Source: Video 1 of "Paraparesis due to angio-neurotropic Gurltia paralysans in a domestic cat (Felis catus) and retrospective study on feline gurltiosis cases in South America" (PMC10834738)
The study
The authors describe a 3-year-old female domestic cat from a rural settlement in southern Chile with pelvic limb weakness progressing over 3 months. Trauma, infection, non-infectious inflammation and tumour were all considered. The cat was euthanised and examined post mortem. Owner questionnaires from 12 earlier cases were also analysed.

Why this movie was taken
It is part of the post mortem examination of the spinal cord. It shows the leptomeningeal vessels near the dorsal nerve rootlets of the lumbar segment, under a dissecting (stereoscopic) microscope. Single view; no stain or fluorescent marker is described, so colours are those of the tissue and lighting. The first frame is dark. The straight black bar is not explained. The "clideo.com" text is an editing watermark. No clock, frame interval or scale bar is given, and many frames are duplicates, so playback speed relative to real time is unsure.

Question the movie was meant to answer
What can be seen in the vessels at this site, and does anything there move or change over time?

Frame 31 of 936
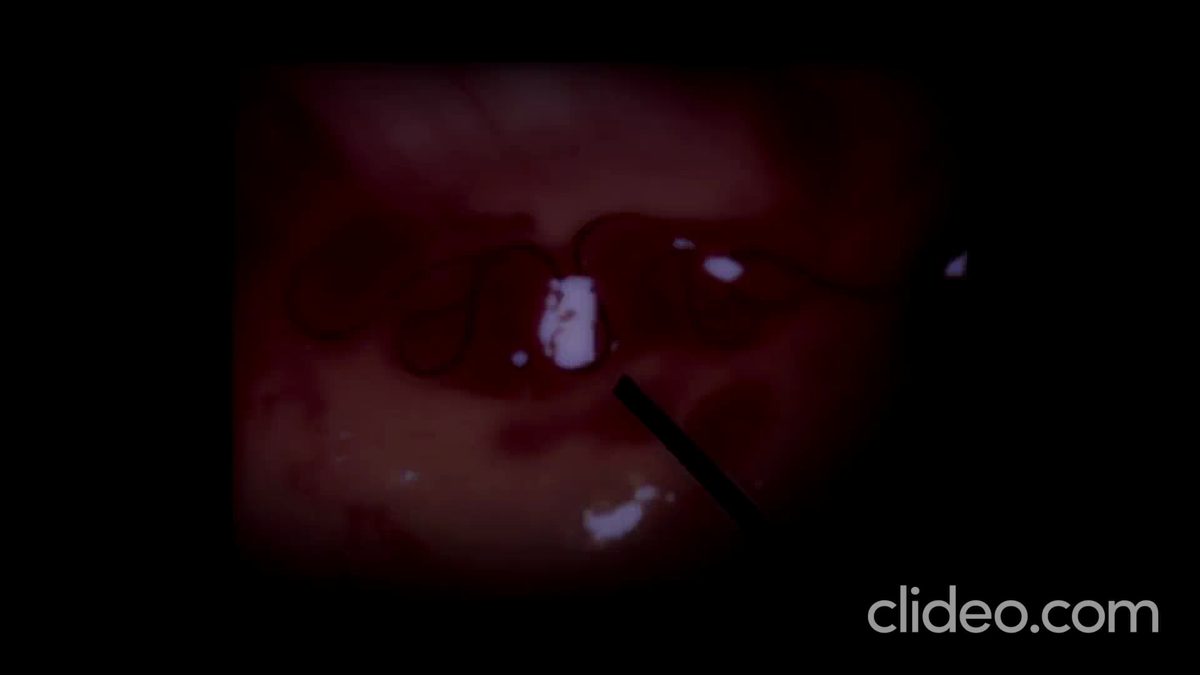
The lumbar cord's surface veins, which run in the leptomeninges (pia and arachnoid), normally drain blood from the cord beside the dorsal rootlets, where sensory axons enter. Blocking that outflow raises venous pressure, so the cord becomes oedematous and poorly perfused, a plausible route to slowly progressive pelvic limb weakness. Here the animal is dead and circulation has stopped, so the vessels can no longer pulse or carry flow. The movie therefore asks whether anything at this site moves by itself.

The vessels look engorged: broad, dark, blood-coloured swellings lie between paler tissue, consistent with congested or varicose veins, although leaked blood could look similar. Through this region winds a thin, dark thread of nearly even width, looping back on itself several times without obvious branching or tapering. That form suggests a nematode, and in cats from Chile the leading candidate is *Gurltia paralysans*, known from other work to live in the leptomeningeal veins of the cord and cause chronic hindlimb paresis. A tortuous small vessel or a stray fibre remains possible, and this dim frame cannot show whether the thread lies inside the vein or on it. Bending independent of the surrounding tissue would point to a live worm.

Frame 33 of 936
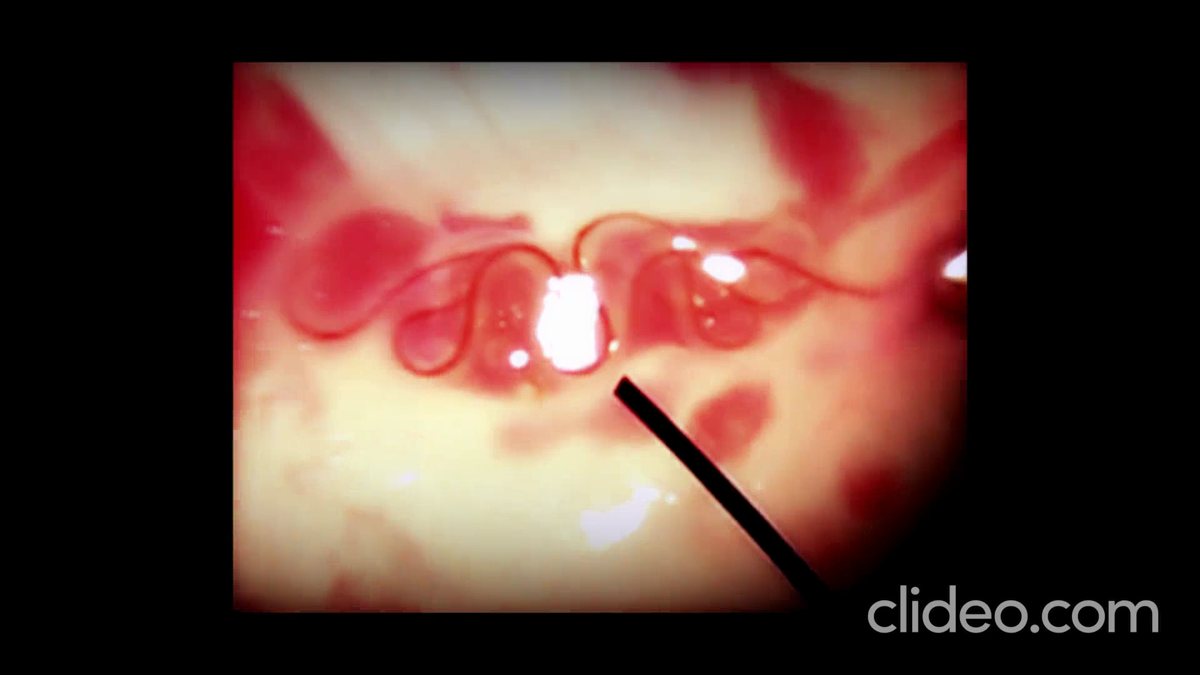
Neither the thread nor the vessels moved over this interval: every loop keeps its earlier position, and the apparent change is the illumination coming up. That says little about whether the thread is alive, because the interval is very short and playback speed is uncertain.

The better light strengthens the nematode reading. The thread keeps a nearly constant calibre through several tight turns and has a blood-like tint, whereas a small vein would be expected to branch or change width. Its tint could come from blood in its gut or from blood seen through and around a translucent body.

Most of its coils lie among blood pools, some of which they outline, as expected if a long worm were folded inside a dilated vein. The blood sits in separate patches, probably partly from post mortem pooling, so these alone do not prove varicosity or obstruction. The vein wall is still not resolved, leaving a position on the surface possible.

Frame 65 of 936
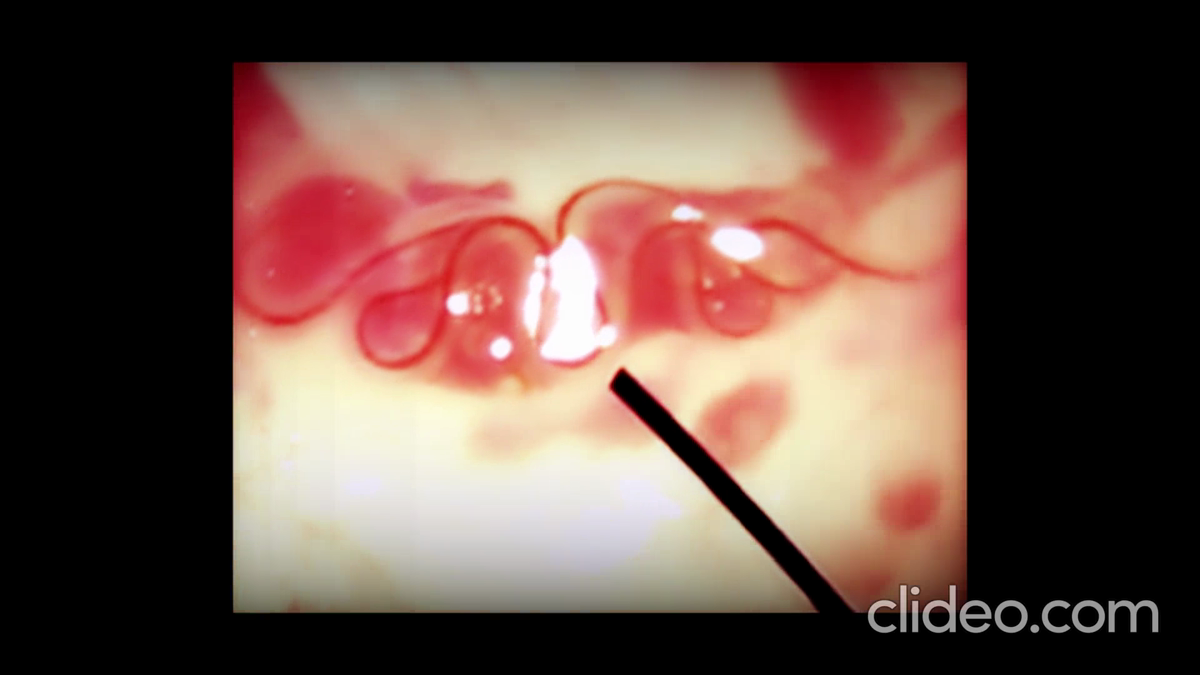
The thread shows no convincing movement of its own. Its coils spread apart and shift, but the neighbouring blood-filled patches do the same, by a little over a tenth, so zoom and repositioning explain the change. Each bend keeps its relation to the blood beside it, with no new curl, straightening or sliding. A dead worm, a sluggish live one in cooling tissue, or an inert strand would all fit.

The clearer view shows smooth loops crossing or bordering blood-filled areas, with nearly constant calibre. Where strands meet they look like overlaps rather than branches: the strand from the outermost loop runs up to the arch beside the central hairpin and seems to pass beneath it, and the low loop next to it closes against its own limb. Beyond the hairpin, fainter nested curves of similar calibre show through the blood, probably deeper coils of the same worm or part of a second one. This still favours a nematode, with *Gurltia paralysans* the likely candidate, over a tortuous venule. Blood lies on both sides of several bends, as expected if the worm occupies a distended vein, but no continuous vessel wall encloses it. Whether it obstructed flow in life therefore remains an inference.

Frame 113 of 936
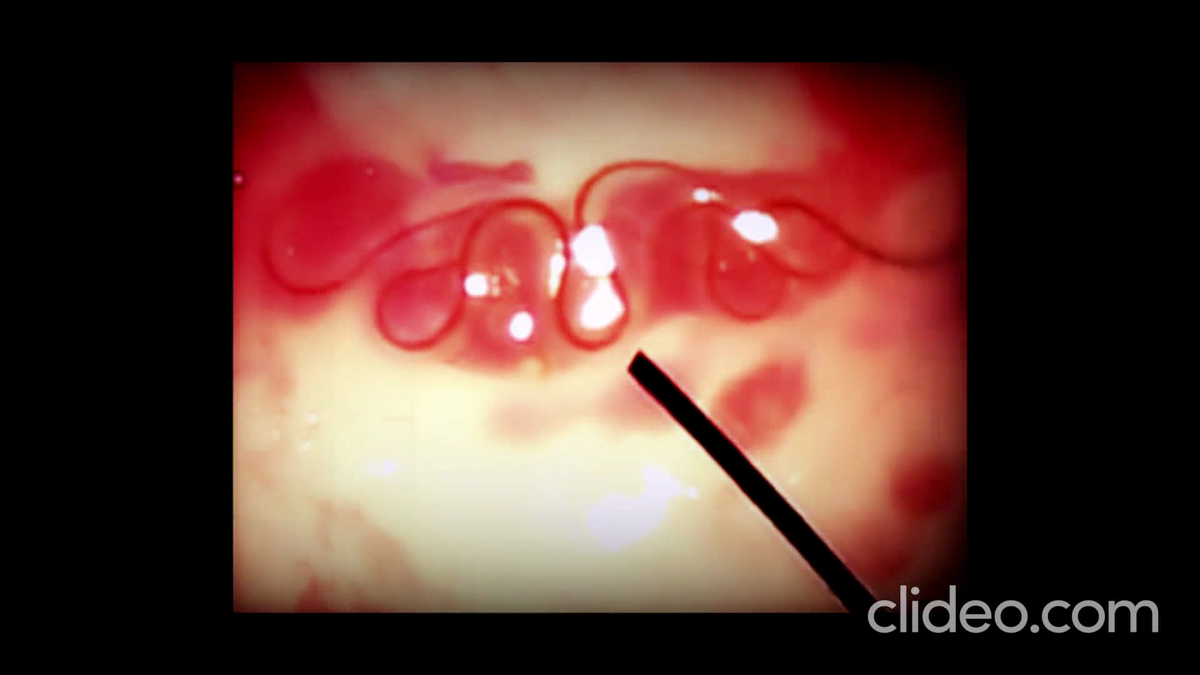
The presumed worm may be starting to bend by itself at one end of its coils. Most of the thread stays fixed relative to the blood-filled patches, which share a small drift with the pointer, as expected from camera movement. The outermost loop, around the large blood patch at one end, departs from this: it draws in more than its neighbours, by roughly one or two thread widths, bringing its curve closer to the patch. Nematodes bend by contracting longitudinal muscle on one side against their pressurised body fluid, so a slow local change in curvature would fit a sluggish live worm. Tissue settling or optical distortion near the field edge could mimic so small a shift, so this remains tentative.

Reduced glare exposes the central hairpin, where the thread turns tightly and continues without branching or narrowing. That strengthens the case for one long nematode, although the enclosing vein wall remains unresolved.

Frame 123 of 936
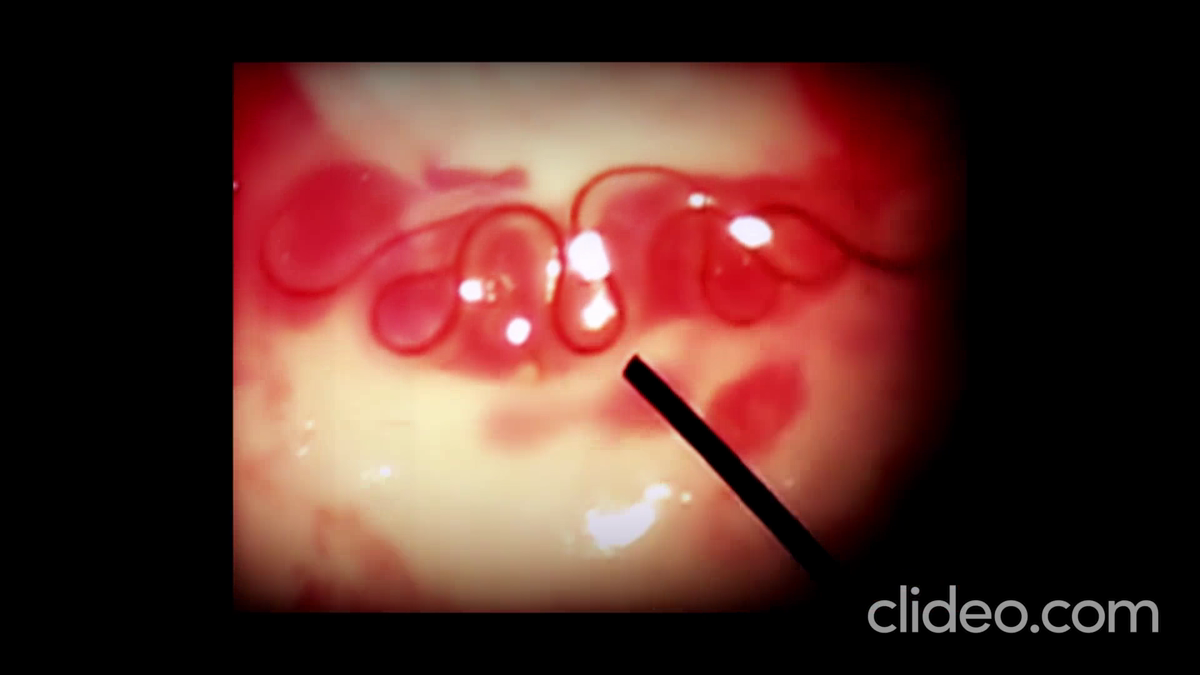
The presumed worm does not bend further over this short interval. Its coils keep their curvature and their places beside the blood-filled patches, and the small shift they make is shared with the tissue and pointer, as expected if the view moves. The outermost loop, which seemed to draw in earlier, now stays fixed around its blood patch. That leaves the earlier hint of active bending unsupported: a live worm contracting its body-wall muscle should keep changing its curves, though one slowed by cooling could pause, and the interval may be too brief to show it.

The pooled blood also stays put. The patch beside the pointer looks richer as the lighting dims, but its outline neither spreads nor shrinks, so this is not refilling or fresh leakage. Static blood fits an arrested circulation, and the movie still cannot separate a quiet live worm from a dead one.

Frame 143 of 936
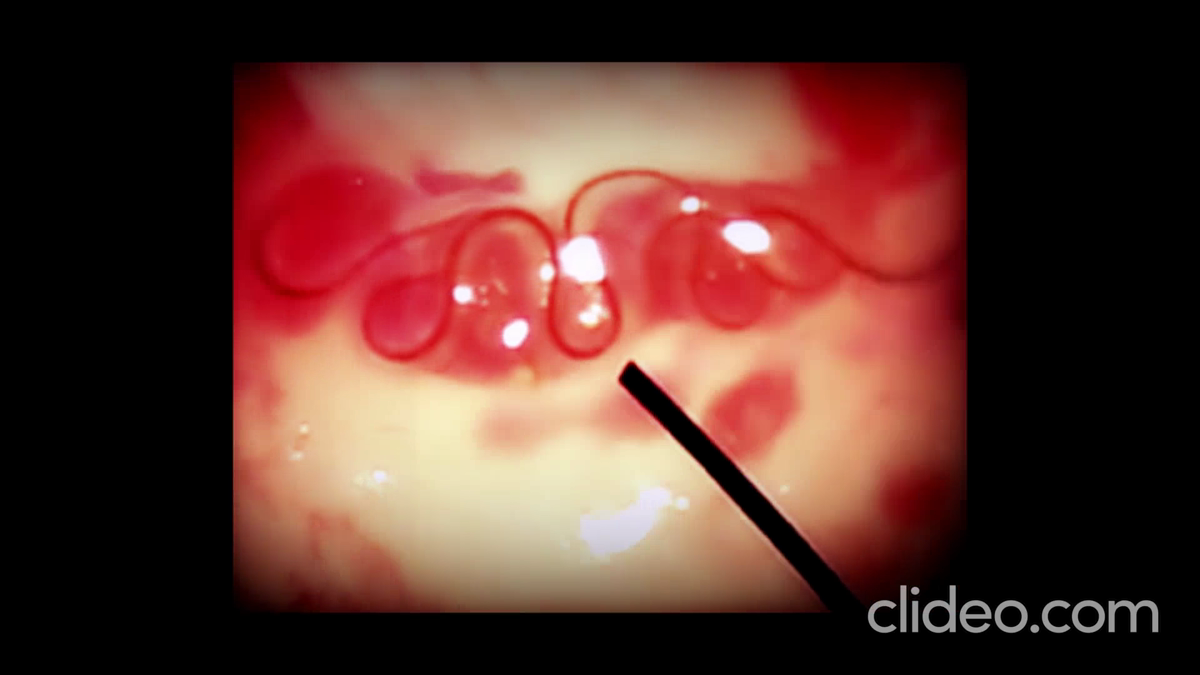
The presumed worm is mostly still, but not entirely. The lower side of its outermost loop draws in past the nearby tissue by roughly half to one thread width, and the arch beside the hairpin leans slightly outward, by less than half a width. Shifts this small could come from weak muscle contraction, or from tissue settling as the view changes, so they give only a slight hint of life. The other coils keep their curvature and drift with the tissue and pointer.

More of the body can also be followed. Beyond the last coil it runs on past the blood-filled region and starts another gentle curve, keeping the same calibre without a branch. This stretch was mostly hidden by shadow at the field edge, so it is uncovered rather than newly extended. A long, unbranched body fits an adult nematode better than a venule, which should receive tributaries along such a course. No head or tail tip is clear, so the movie cannot yet give its length or sex, or exclude two worms lying together.

The dark patch appearing at the edge is probably also pooled blood, exposed by the light rather than freshly leaked. The patch beside the pointer pales without changing outline, so it is not draining.

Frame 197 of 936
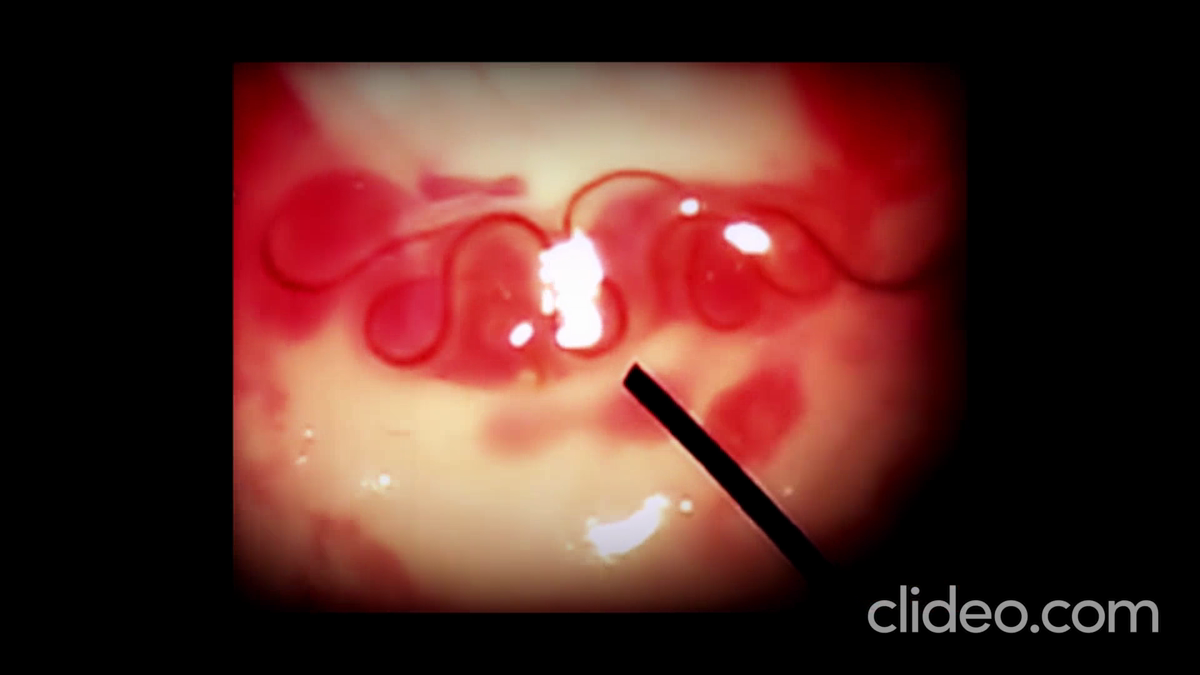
The presumed worm now appears to bend by itself, which makes a sluggish live nematode more likely than an inert strand. The blood patches and pointer share only a small drift, but parts of the body depart from it gradually. The curve running out beyond the last coil deepens and shifts toward the coils by about two thread widths. The arch beside the central hairpin leans away from it and flattens slightly, and the outermost loop at the other end draws in by one to one and a half widths. The fainter curve in the blood beyond the hairpin slides toward it by about one width, so it too seems to be part of a worm rather than fixed vein wall. Uneven muscle contraction along a pressurised body would probably produce such slow, local changes. Tissue relaxation or edge distortion could still contribute.

Reflections over the hairpin spread steadily while others hold, so the wet surface there may be deforming, perhaps as the worm pushes beneath it, though shifting light could do the same.

This revives the tentative bending at frame 113, which I called unsupported at frame 123. The pooled blood stays in place, so resumed flow is not driving the motion.

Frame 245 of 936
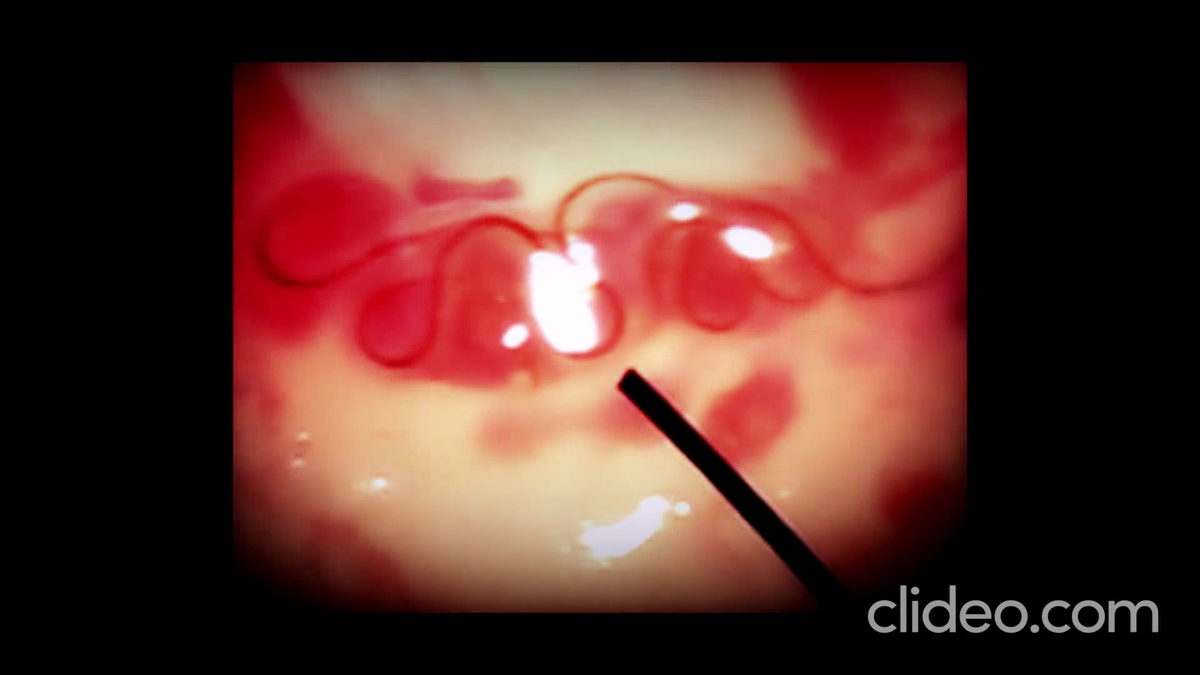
The presumed worm keeps bending slowly and locally, now at both ends of its visible coils, which adds support for it being alive. The blood patches and pointer share one small drift, but the curve beyond the last coil does more. Its lowest point slides toward the coils by one and a half to two thread widths and its outer arm flattens, mostly late in the interval. At the other end the lower side of the outermost loop draws in by about one and a half widths relative to the tissue beside it. Muscle shortening on one side of the body and then further along would probably look like this. The far stretch also leaves shadow as the light improves, so part of its apparent change may be better visibility of its outer arm. The arch beside the hairpin leans a little further away from it, by less than one thread width.

The reflection over the hairpin merges and changes shape while its neighbours change little, so the wet surface there may still be deforming above the worm, although changing light remains possible. The pooled blood keeps its outlines, so neither flow nor leakage explains the motion. No tip emerges, and the body does not crawl forward.

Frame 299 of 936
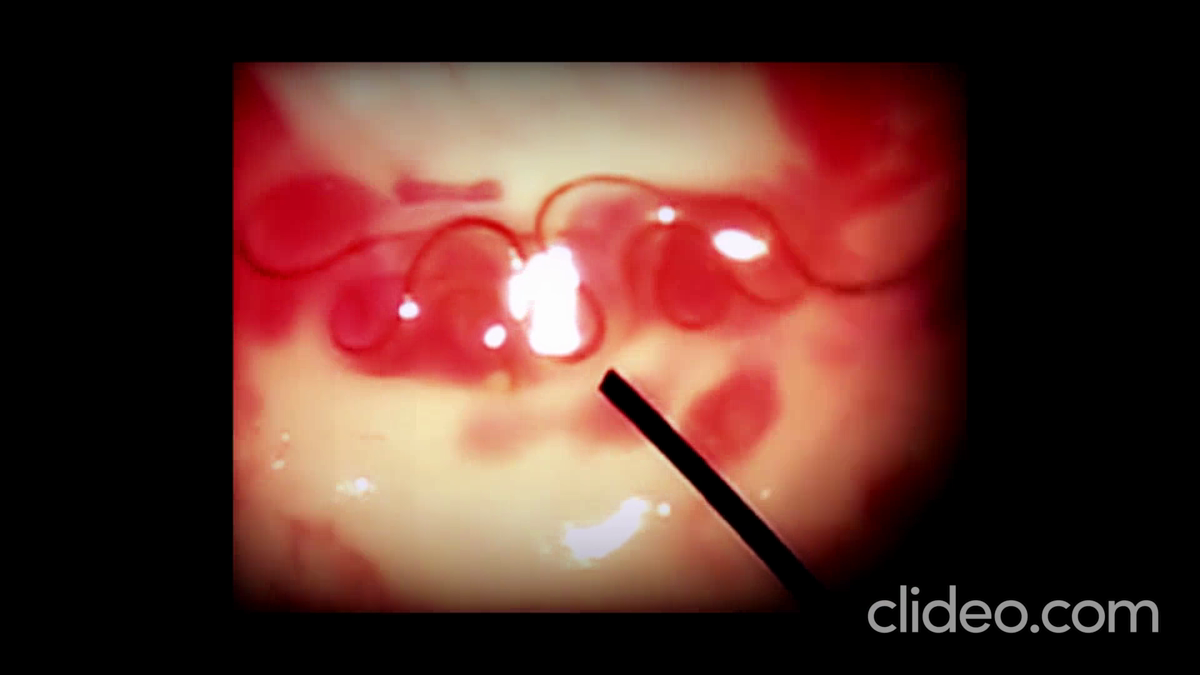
The presumed worm is now bending within the coils themselves, which strengthens the case that it is alive. The blood patches by the pointer slide together as the view drifts, but the low loop beyond the arch next to the hairpin departs from them. Its turn gradually rises and moves outward, away from the hairpin, by two to three thread widths. The limb joining it to the arch leans the same way, widening the arch, while the outermost loop becomes slightly shallower. Linked changes in neighbouring bends probably reflect muscle contraction redistributing curvature along a pressurised body; passive recoil of a tense coil remains possible.

A new reflection appears early on the moving limb, grows and persists, consistent with the wet surface deforming there. The blood cupped by the loop moves with it, as expected if both share a distended vein, though no wall is resolved.

The curve beyond the coils is now nearly still, so activity is uneven along the body. The round dark patch near the field edge appears and fades with the lighting, giving no evidence of bleeding.

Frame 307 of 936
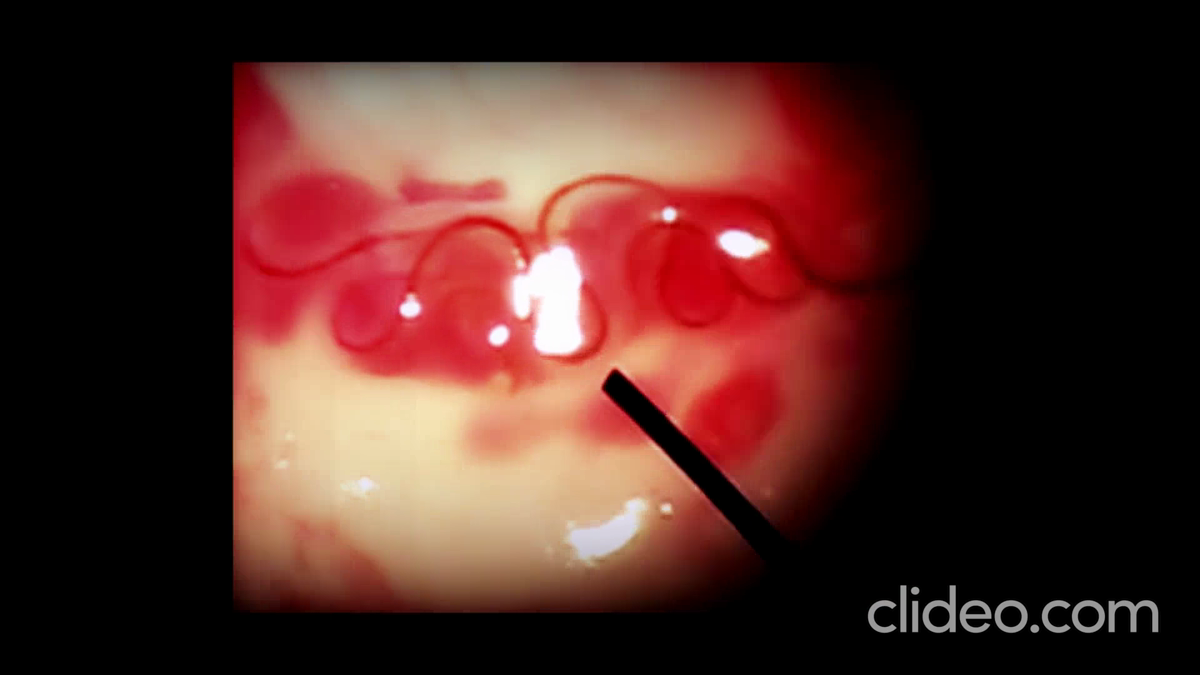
The presumed worm makes no clear new bend over this very short interval. Its coils, the blood patches and the pointer all share a drift of less than one thread width, and the loops keep their curvature. The loop that rose earlier, low beside the hairpin's arch, holds its new shape instead of springing back. A pause between slow muscle contractions would fit, as would a strand that has settled into a relaxed position, so this neither strengthens nor weakens the case for life.

The far curve seems to shorten only because shadow advances over it; its visible part stays in place, so the worm is not withdrawing. As the light falls, the body stands out darker along the outermost loop, passing around the blood without a branch or change in calibre, which still favours a nematode over a venule. The blood deepens in tone but keeps its outlines, giving no sign of refilling or leakage.

